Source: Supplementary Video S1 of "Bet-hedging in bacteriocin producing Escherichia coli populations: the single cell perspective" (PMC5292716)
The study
The authors follow E. coli MG1655 that carry colicin operons (A, E2 or E7) on plasmids, using time-lapse microscopy of single cells growing into a monolayer. Colicins are toxins that kill close relatives of the producer; an operon holds a toxin, an immunity and a lysis gene.

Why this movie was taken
It is the colicin E2 strain without any added inducing agent. Cells carry pBR322 with the colicin E2 operon and the low-copy reporter plasmid pUA66, in which the colicin E2 promoter drives gfpmut2. Green reports activity of that promoter, used as a proxy for colicin expression. Cells from an M9 culture grow on an M9-glucose agar pad with ampicillin and kanamycin at 37 °C. Single panel; it appears to be green fluorescence over phase contrast (100x oil lens). Images were recorded every 10 min; no clock or scale bar is visible in the frames seen. Whether green brightness is scaled equally in all frames is not stated.

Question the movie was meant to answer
How is the green signal distributed among cells and over time as the population grows, and how do the cells look and divide?

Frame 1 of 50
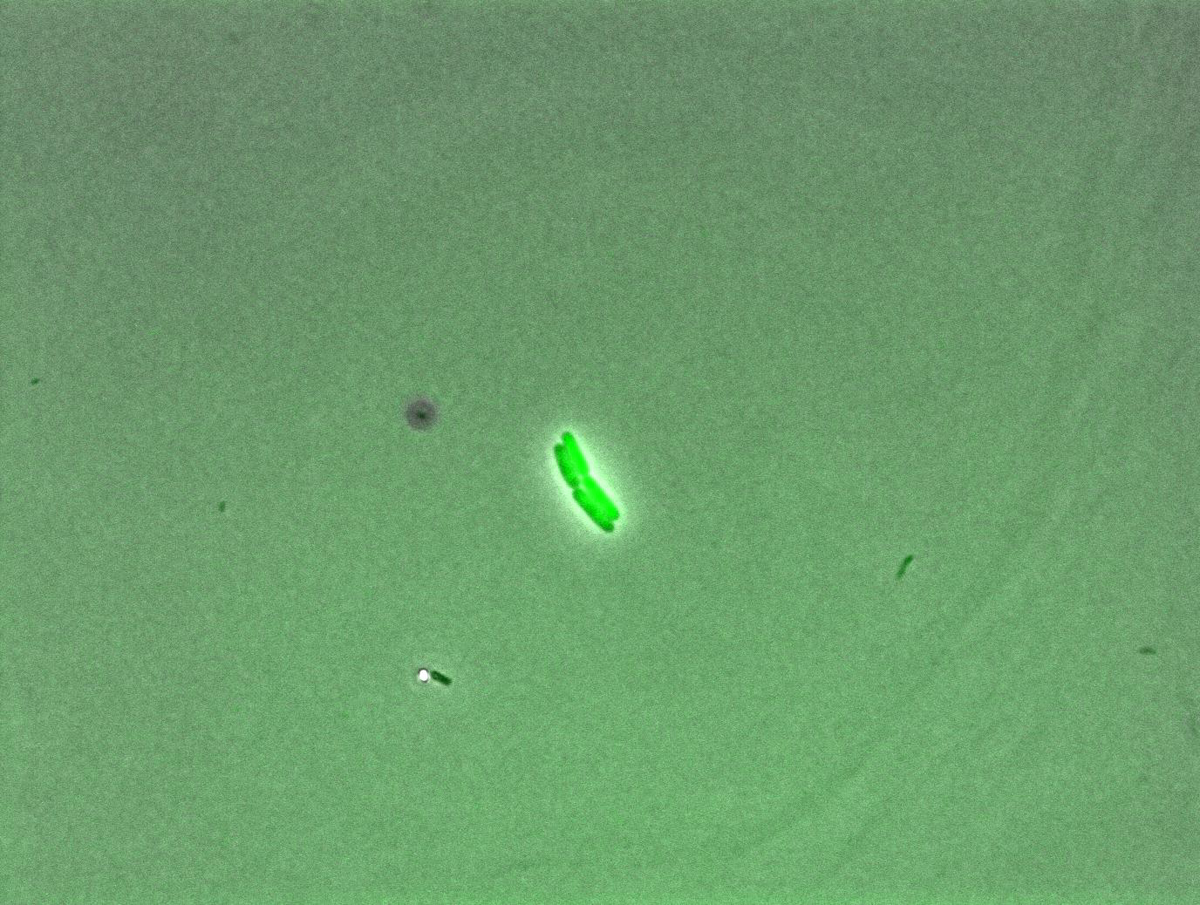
These E. coli carry a toxin operon that they normally keep almost silent. From other work, LexA represses the colicin E2 promoter. DNA damage makes RecA filaments trigger LexA self-cleavage, and the promoter opens as part of the SOS response. The operon encodes a DNase toxin, an immunity protein that blocks it inside the producer, and a lysis protein that releases the toxin and usually costs the producer its life, so expression is typically confined to a few cells. Here no inducer is added, so any activation must come from basal leakage or chance damage. GFP reports promoter activity only: it does not show toxin release, and because it is stable, signal can outlast the activity that made it.

The microcolony is now four short rods in a two-by-two array, the arrangement expected after two divisions of one founder, with no filaments or lysis. All four carry reporter signal, stronger in one end-to-end pair than in its neighbours. If end-to-end cells are sisters, the difference probably follows lineage through inherited GFP, though unequal ongoing expression is possible. Display scaling is unknown, so this may still be low basal expression. A few isolated, dark rod-like bodies nearby lack comparable signal and may be inactive cells or debris.

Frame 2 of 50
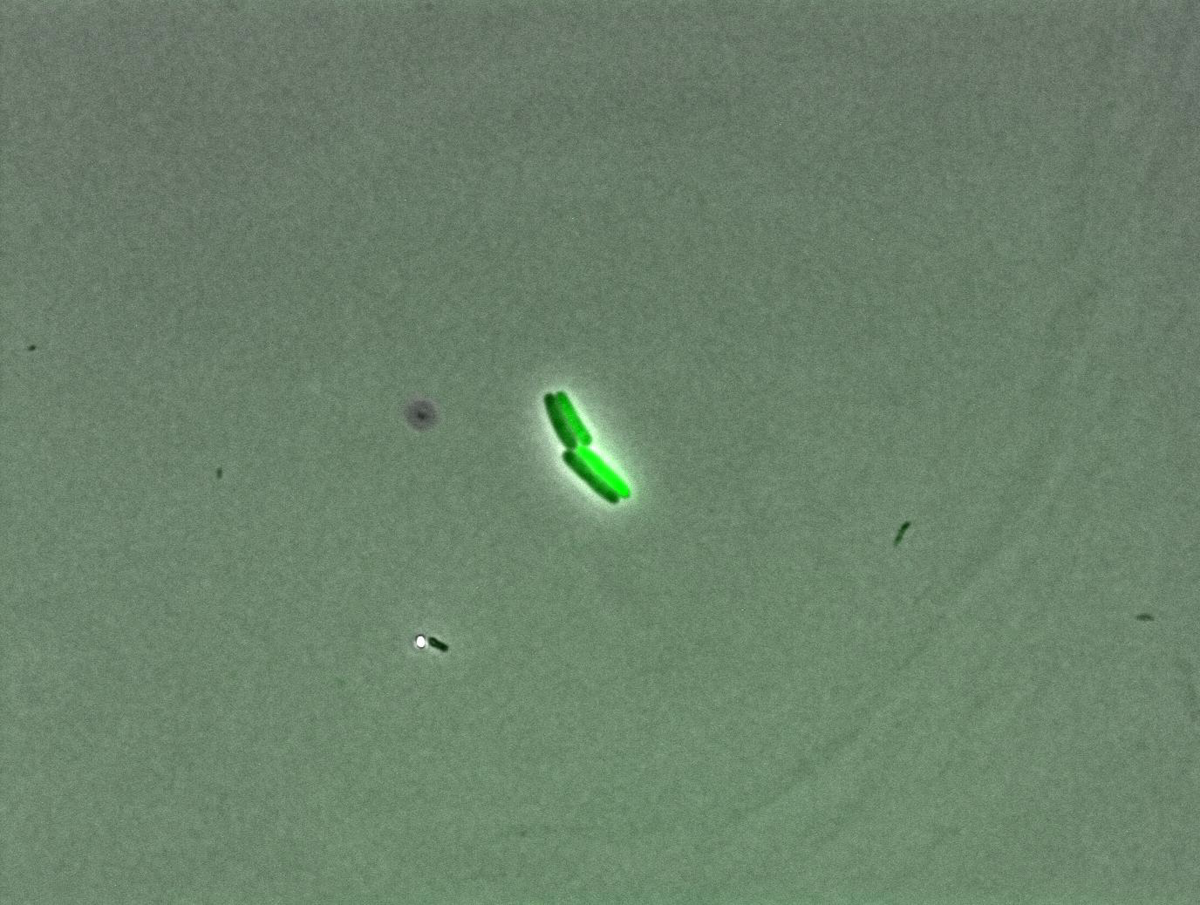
The four cells are growing without dividing: each rod has lengthened by roughly a quarter to a third, and all remain smooth and tightly paired, with no new septum visible. That pace suggests a healthy cell cycle with a mass doubling of around half an hour, so whatever promoter activity they carry is not yet slowing growth or causing visible lysis.

Reporter differences between the cells are now clearer. One cell is much the brightest, its end-to-end partner is intermediate, and the two flanking cells are dim. The earlier idea that signal simply follows an end-to-end pair therefore needs softening, since those two partners also differ; unequal ongoing expression or uneven reporter plasmid copy number could add to inheritance. The empty pad darkened too, so overall dimming cannot be read as promoter shutdown, although growth would dilute GFP unless synthesis kept pace.

The isolated dark bodies did not elongate, which supports their being inactive cells or debris.

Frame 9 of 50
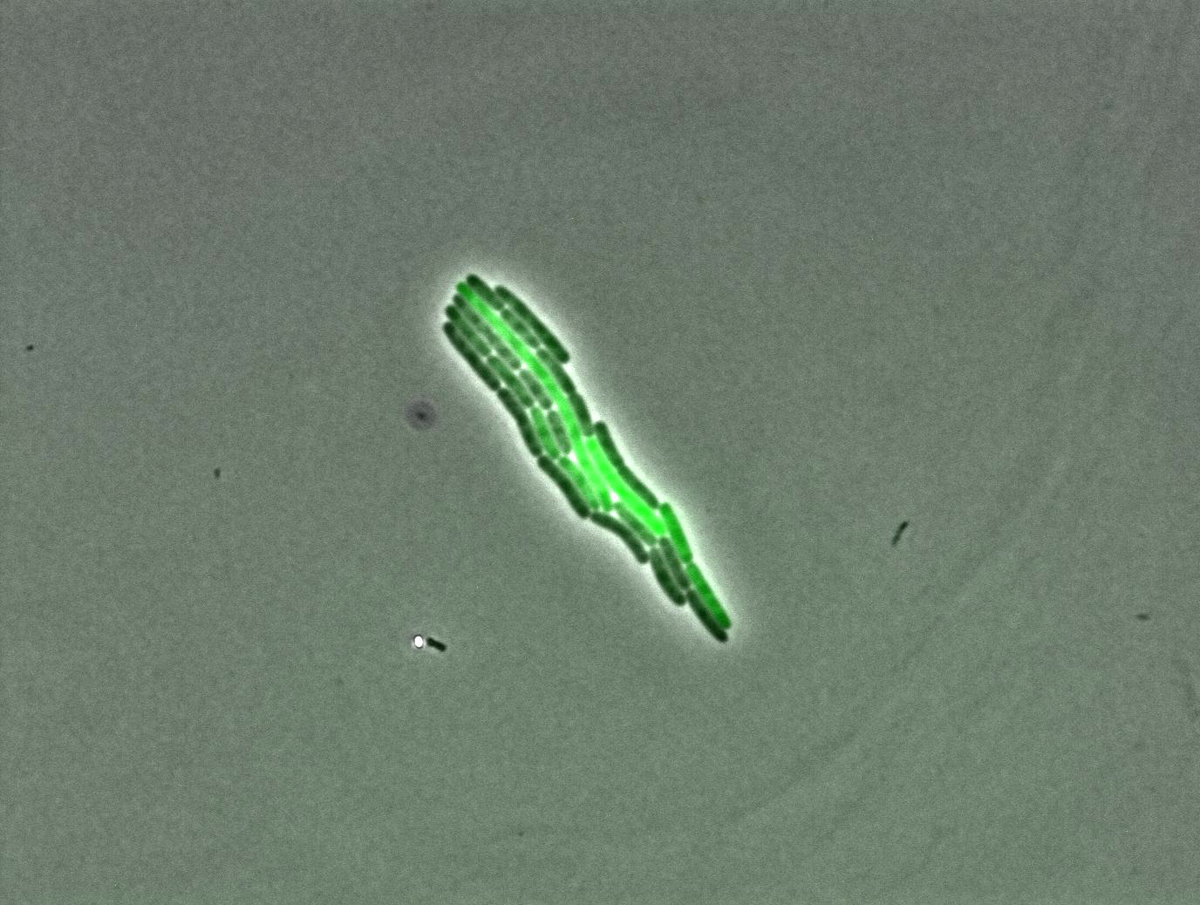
The microcolony is growing exponentially, from four cells to roughly 30 in 70 minutes, or a doubling about every 25 minutes. Dim cells keep dividing into short, regular rods, and no cell has visibly lysed. Growth pushes the rods end to end and makes them slide past one another, so the colony stays a narrow, aligned raft.

Reporter signal remains concentrated in one lineage. The brightest cell's descendants form a strong file through the raft's core, flanked by dim cells, which supports inheritance of stable GFP more than independent switching in scattered cells. Dilution over nearly three doublings should cut inherited GFP about eightfold, so the persistent contrast with dim relatives could reflect inheritance alone or some continued synthesis; unknown scaling prevents a choice. A tip cell has faded, as dilution would predict.

The bright lineage divides like the rest. Phase contrast shows septa beneath the glow: the brightest founder split at about the length its dim neighbours did, and its daughters split again about 20 minutes later. Whatever colicin-promoter activity it carries therefore brings no visible SOS division block and no visible death.

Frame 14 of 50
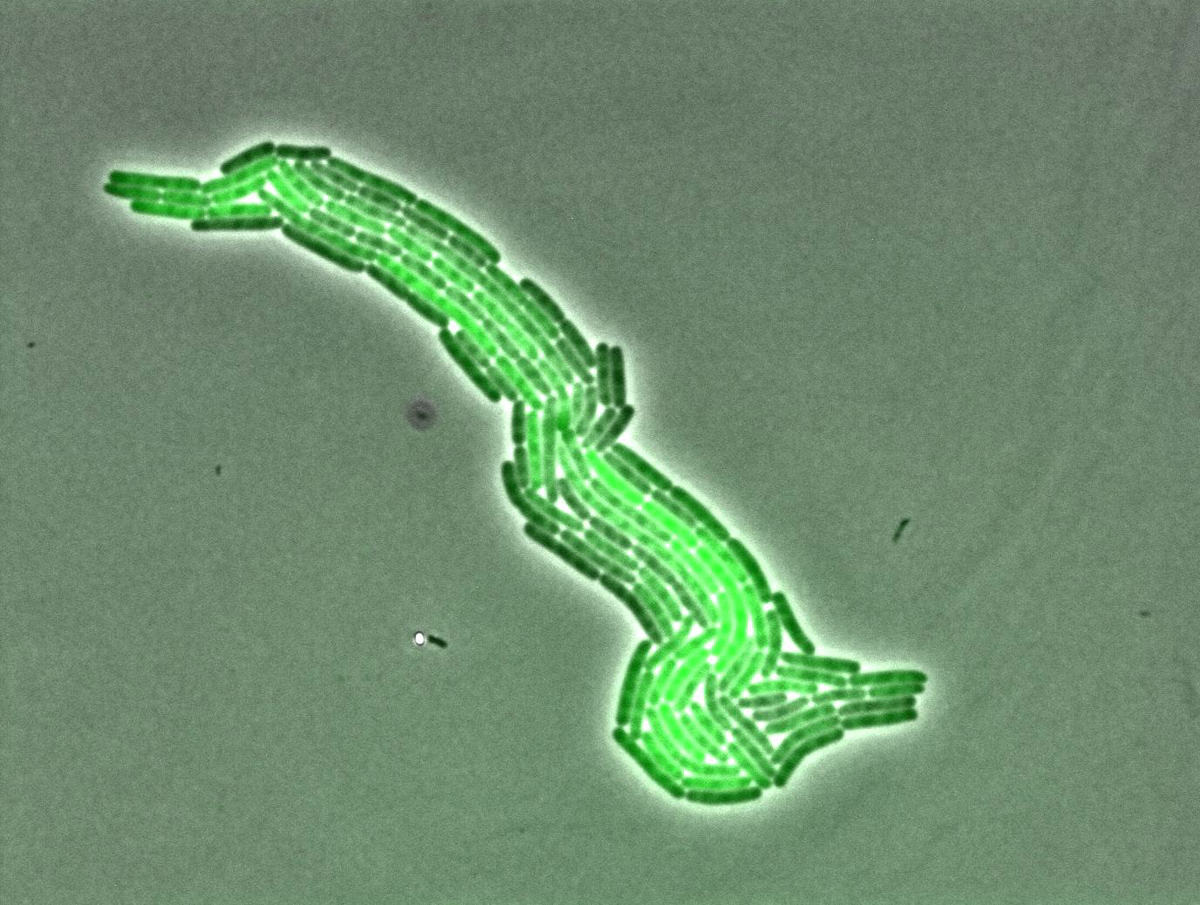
The microcolony keeps growing exponentially, reaching roughly 100-130 cells, about two doublings in 50 minutes, so basal reporter activity still goes with healthy growth. Growing rods push along the raft's axis while adhesion and drag on the pad probably resist its lengthening. The raft first bends near one tip, then buckles into a folded lobe with a second kink at mid-length. Small gaps open where files shear apart; they look like packing defects, not lysed cells.

The brightest lineage has multiplied into a block of short rods running into the folded end, with clear septa, so it still divides at the colony's pace. Its contrast with other core cells has softened, as dilution of inherited GFP would predict, while low promoter activity could keep the rest visible. Rim cells look darker, but crowded core cells also collect their neighbours' glow, so position is not evidence of regulation. No isolated cell has switched on strongly.

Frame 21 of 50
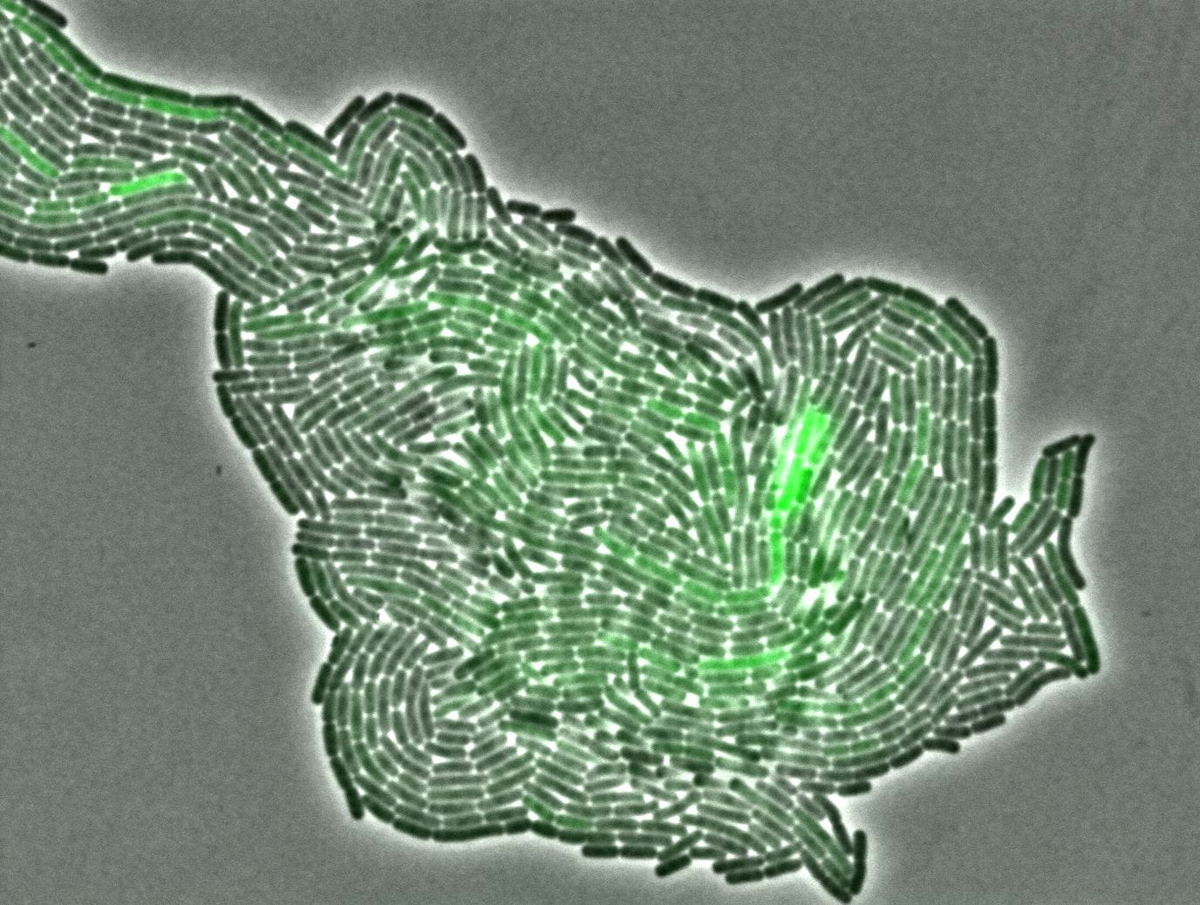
A few cells now diverge sharply in colicin-promoter activity while the colony folds and piles up. From about 160 minutes single rods near the fold stand out. The descendants of one bright file beside the fold, followed for 40 minutes, form the small cluster of side-by-side and end-to-end rods that now far outshines its neighbours. A few separate rods and files, including some in the elongated arm, are moderately bright.

Inheritance alone no longer explains this: equal dilution preserves brightness ratios between equally growing cells, so the widening contrast suggests fresh GFP synthesis, perhaps from spontaneous SOS activation, although slower growth would also retain GFP. The dim majority brightens and darkens together with the empty pad, so its dimming cannot be read as repression.

The visible colony has grown nearly fourfold in 70 minutes, but its gain fell from about 30% to about 10% per ten minutes. Part of it is out of view, and rods overlap at the fold from about 160 minutes, so a second layer probably hides growth; rods have also become shorter. The brightest cells remain rod-shaped, some with visible constrictions, and none clearly lyses.

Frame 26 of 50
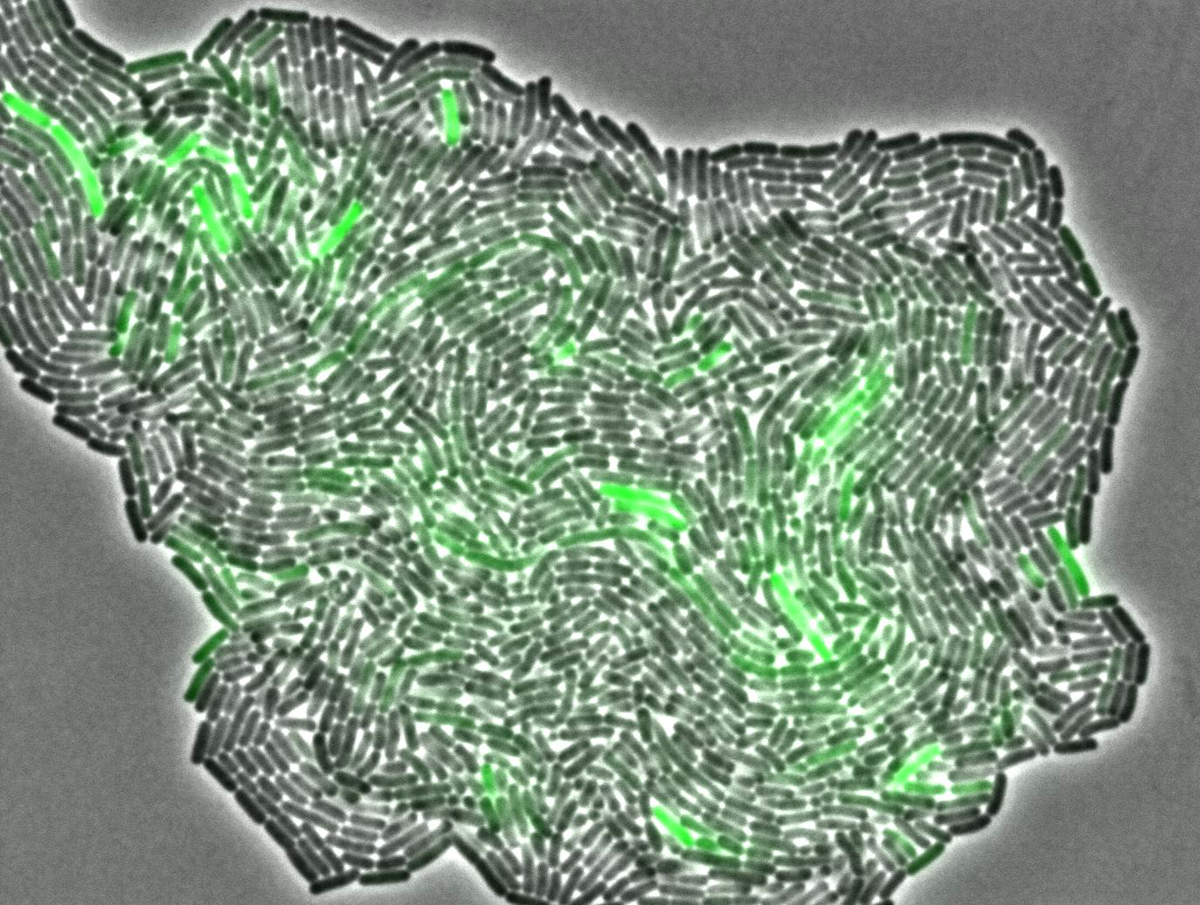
The E2 promoter now fires as scattered, separate events rather than in one family. New bright rods have appeared in the arm, near the upper edge, at the far rim and in the lower colony, several among dim neighbours. That local contrast argues for fresh GFP synthesis in unrelated lineages, probably spontaneous SOS activation after chance DNA damage, although the pad's changing tint still limits comparison of brightness over time.

Activation need not stop growth. One arm cell brightened within ten minutes, reached roughly twice its neighbours' length, then resolved into two bright rods. A brief SulA delay could explain that, though an unresolved sister pair would look similar. The earlier bright cluster has spread and lost contrast, as if its activity eased and growth diluted its GFP. No bright cell clearly lyses.

The colony covers only about 1.5 times its former visible area after 50 minutes, a span that earlier gave a fourfold gain. Overlapping rods across the core strengthen the second-layer reading, and one edge is leaving view, so area alone cannot show how far growth itself has slowed.

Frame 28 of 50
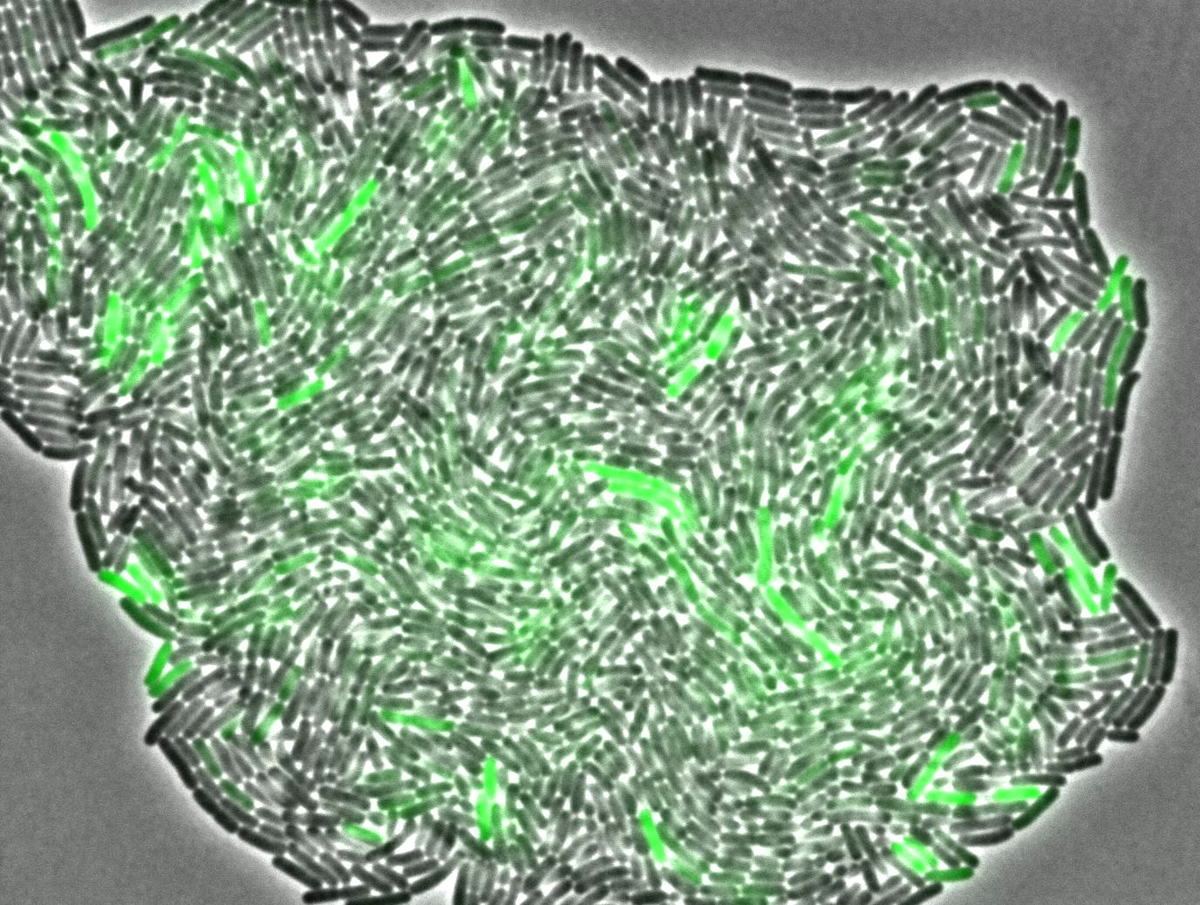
More cells are switching the colicin E2 promoter on, each at its own time. A rod near the far upper corner of the colony rises from barely visible to clearly bright in two steps over 20 minutes, while rods on the nearby rim and in the opposite rim brighten too. Rim cells receive little neighbour glow, so their signal is probably their own, and the earlier dark rim was not a region barred from expression.

Several activations include adjacent rods, notably a small central group and a parallel pair near the arm, that brighten together. They may be kin that inherited a common SOS state or DNA damage, although shared local stress is possible.

Cells bright at the start mostly remain intact, with no clear lysis. In other work, CsrA restrains lysis-gene translation and delays release, which could contribute here. One older bright file is breaking up and blurring as overlapping cells spread through the core, so its fading need not mean promoter shutdown.

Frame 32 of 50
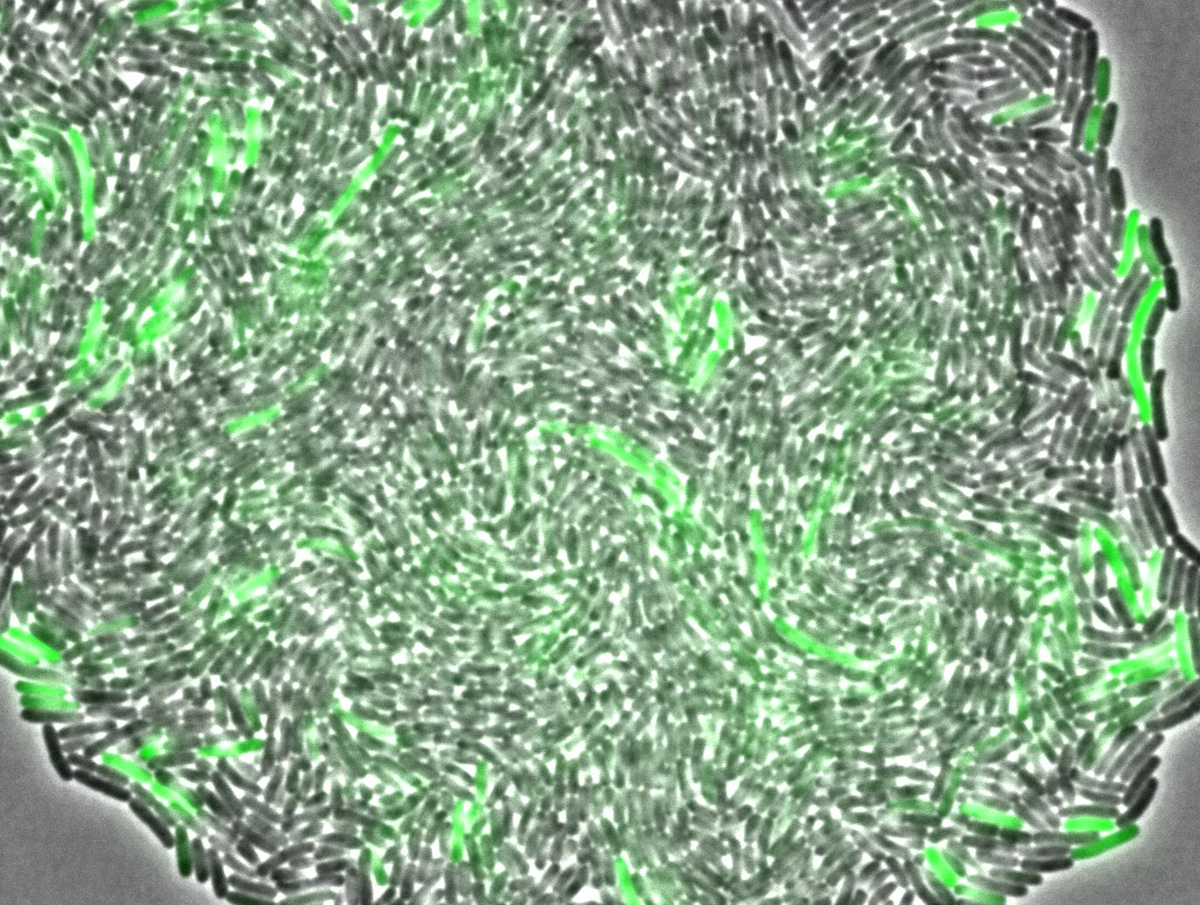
The colicin E2 promoter keeps firing cell by cell, and highly expressing cells now rarely seem to divide. Two end-to-end rods just inside the lower rim jump from dim to bright within ten minutes, then hold their signal while lengthening only modestly; their matched timing suggests sisters sharing an SOS state. Rods at both far rims and the upper corner also brighten, while one near that corner fades.

One strongly expressing rim cell is becoming a filament. In phase contrast it is one unbroken, curved rod that has lengthened about 1.6-fold in 30 minutes, to three or four times its neighbours' length, while rods beside it divide. Growth without division is what SulA blocking FtsZ would produce, though the movie does not report SulA. An isolated bright rod in the interior, by contrast, barely elongates in 40 minutes. SOS state or the burden of expression could hold it back, but the colony also spreads slowly there, with blurred, overlapping core cells, so layering and nutrient limitation are alternatives.

One bright cell near the lower rim becomes compact and blurred, perhaps tipping upright or failing. No lysis is clear.

